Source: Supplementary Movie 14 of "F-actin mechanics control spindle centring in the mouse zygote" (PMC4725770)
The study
The authors fertilise mouse eggs in vitro, film the one-cell embryos live by spinning disk confocal microscopy, and study how the cytoskeleton and the mechanics of the cell cortex relate to where the pronuclei and then the chromosomes sit before the first division.

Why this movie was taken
It is part of the description of myosin-II, a regulator of cortical tension, in untreated (control) embryos around the first mitosis. The embryo was injected with RNA for SF9-GFP, an intrabody that labels myosin-II. The signal is shown as an intensity colour scale: the caption gives blue for lower and orange for higher intensity; in the frames the lower end looks purple. Chromosomes are not labelled. Single panel, one confocal plane, one frame per hour, 3 frames. No clock or stage is printed. Scale bar 10 µm.

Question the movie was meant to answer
Where is myosin-II in the one-cell embryo, and does its distribution between cytoplasm and cortex change over the period around the first mitosis?

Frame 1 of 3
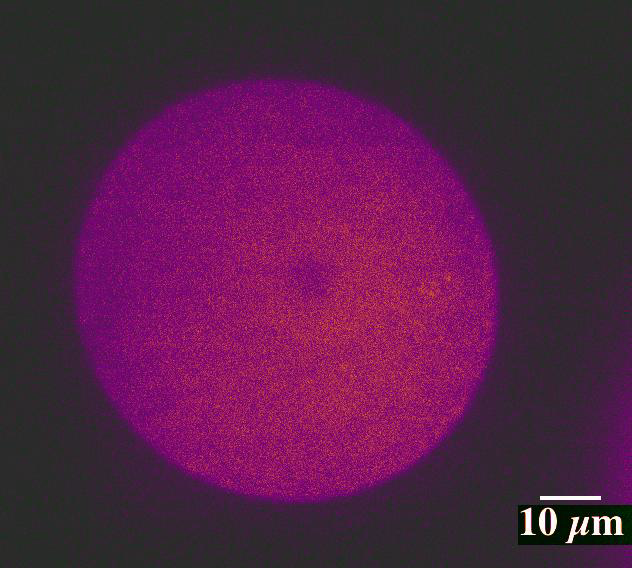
The one-cell mouse embryo must bring its two pronuclei together near the middle, break down their envelopes, build a spindle and split into two equal cells. Under its membrane lies a thin actin cortex. Where myosin-II joins that cortex as filaments and its light chain is phosphorylated, it pulls on actin and raises cortical tension; myosin-II held in the cytoplasm cannot tense the surface. The movie asks how the embryo divides myosin-II between these two pools around first mitosis. SF9-GFP reports where myosin-II is, not whether it is active, and any unbound intrabody adds to the cytoplasmic signal.

At this point the embryo holds most of its detectable myosin-II in the cytoplasm: SF9-GFP fills the cell, and its edge fades out with no brighter cortical rim. The cell is round, about 70 µm across, with no furrow, so it has not begun to cleave. The somewhat stronger signal on one side, with a few small bright spots, may be a real bias or uneven illumination. A central zone about 7 µm wide is poor in probe. It is small for a whole mature pronucleus, so it could be a nucleolus, a pronucleus grazed by the focal plane, or a chromosome and spindle region; without a DNA label, the stage remains open.

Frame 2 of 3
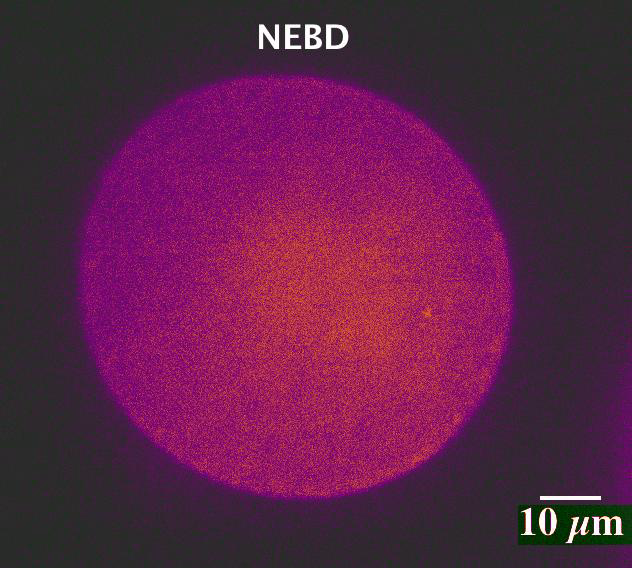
The embryo has now entered mitosis: the frame is marked NEBD (nuclear envelope breakdown), so pronuclear contents can mix with cytoplasm. The probe-poor central zone has gone, and SF9-GFP is now strongest across a diffuse middle region about 28 µm wide. The earlier frame, an hour before, therefore predates breakdown, which argues against that zone being a chromosome and spindle region. It was more likely part of a pronucleus, perhaps a nucleolus precursor body: in mouse zygotes these total about 620 µm³ per pronucleus, roughly a 10 µm sphere, and their oocyte counterparts disassemble when the nucleus breaks down (PMC6101414). A focus shift could also remove it.

The central brightening may be probe filling the former pronuclear space, where few organelles exclude it; it need not mean myosin-II has assembled there. Signal rises by about a tenth over the whole cell, perhaps because the embryo is still making probe from the injected RNA, so brightness alone does not show redistribution.

Most detectable myosin-II is still cytoplasmic. However, a faint rim has appeared within 1-2 µm of the surface, about 5% above the cytoplasm beneath it on the displayed scale and uneven around the cell. An equally sharp cell edge an hour earlier showed no such rim. Some myosin-II has possibly joined the cortex, though probe filling a newly organelle-free layer would look similar. The cell remains round and unfurrowed.

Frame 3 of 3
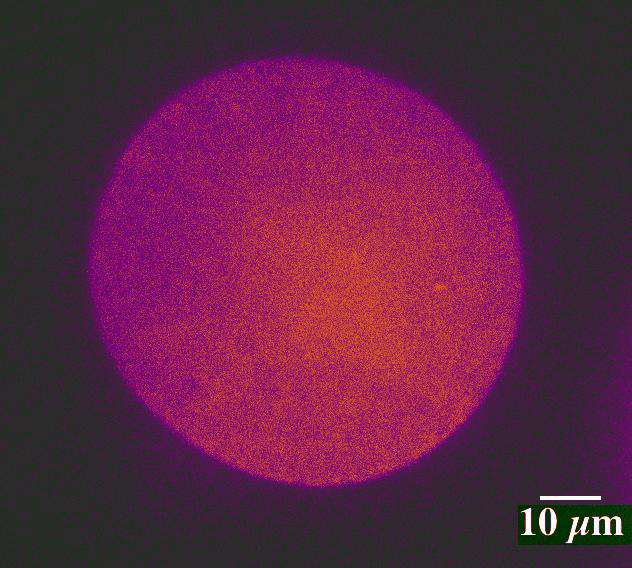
At least an hour after envelope breakdown, the embryo still keeps most of its detectable myosin-II in the cytoplasm. The faint rim seen at NEBD has faded: the outermost 1-2 µm is no longer brighter than the cytoplasm beneath it, although the cell edge is just as sharp. If that rim was cortical myosin-II, its rise was slight and short-lived. The embryo is probably still in mitosis, since the first mouse mitosis takes a median of about 96-111 minutes from envelope breakdown to anaphase (PMC5575289). It remains round and about 70 µm across, with no furrow or local enrichment marking a contractile ring.

The broad central signal persists, still about 28 µm wide, but stands out less from the outer cytoplasm, because SF9-GFP has risen further across the whole cell. Its apparent shift to one side mostly follows a brightness slope that has stayed the same in all three frames, so myosin-II is not clearly moving that way. In mouse zygotes mitochondria and endoplasmic reticulum gather around the first spindle (PMC12339001), so the probe may be filling the organelle-poor space inside such a ring, though no spindle is visible here. One small bright spot remains at nearly the same place as before, probably a stable cluster of probe or myosin-II.

The three hourly frames thus show no lasting cytoplasm-to-cortex shift. A thin cortical pool could be masked by the cytoplasmic signal, and cortical tension was not measured here.

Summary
The zygote must carry its chromosomes to its centre and split evenly. Myosin-II can raise cortical tension only where active filaments pull on the actin under the membrane, so its split between cytoplasm and cortex matters. One hour before the frame marked NEBD, SF9-GFP fills the embryo without a brighter rim, and a central zone about 7 µm wide is poor in probe. This is probably a nucleolus-like body or part of a pronucleus. At NEBD (0 h) that zone is gone, which fits pronuclear disassembly but also a focus change; the middle of the cell is brighter, and a faint rim, about 5% above the cytoplasm beneath it, appears. At +1 h the rim has faded and the central signal persists, less distinct because the whole cell has brightened. A one-sided brightness slope stays the same throughout, so it is not redistribution. The embryo stays round, about 70 µm across, with no furrow or equatorial band, so division is not captured. At +1 h it is probably still in mitosis. Neither myosin-II activity nor tension is reported by this probe.

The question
Partly answered. All three frames show most detectable myosin-II in the cytoplasm. The edge shows no excess at −1 h, a slight, uneven excess at NEBD, and none again at +1 h, with equally sharp cell edges. So this embryo shows at most a small, transient rise near the cortex and no lasting shift. Another control from this study, expressing the actin probe GFP-UtrCH, keeps a strong actin cortex through this period, so SF9-GFP does not simply follow actin. In mouse oocytes a thickened actin cortex excludes myosin-II and lowers tension (PMC7125192); whether that applies here is not shown. A weak rim does not mean the cortex lacks myosin-II: unbound probe and out-of-focus cytoplasmic signal could hide a thin layer, and hourly sampling could miss a brief change. One embryo without a membrane marker cannot settle it. Anaphase and cytokinesis are not shown.

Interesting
First, the central signal rises at NEBD, from about 12-15% to about 34% above the outer cytoplasm once the brightness slope is removed, and is about 25% above it at +1 h. The probe may fill organelle-poor space around the chromosomes, inside the ring of mitochondria and endoplasmic reticulum known to form around this spindle (PMC12339001), or myosin-II may gather there. Confidence is good that it rises, low on the cause. Co-imaging DNA, organelles and free GFP, then staining endogenous myosin-II, would separate these.

Second, the probe-poor zone is smaller than a mature pronucleus, about 23 µm across in the GFP-UtrCH control, and no large dark pronuclei appear. The probe may enter pronuclei and be kept out only of a dense nucleolus-like body; the centre is already slightly brighter around the dark zone before NEBD. Filling at NEBD would then explain less of the central rise. Confidence is low, because one plane may miss the pronuclei. Z-stacks with DNA and nuclear-envelope markers would test this.

Third, the faint rim at NEBD could be brief myosin-II recruitment, or probe filling a layer that organelles have just left. Confidence is moderate that it is present in this frame, low on the cause. Faster imaging of several embryos with a membrane marker and free GFP would test it.

Fourth, a few bright spots lie off-centre before NEBD, and one is seen in each later frame, at nearly the same place in the cell. They could be myosin-II clusters, probe aggregates or autofluorescent bodies. Uninjected embryos and myosin-II antibody staining would help.

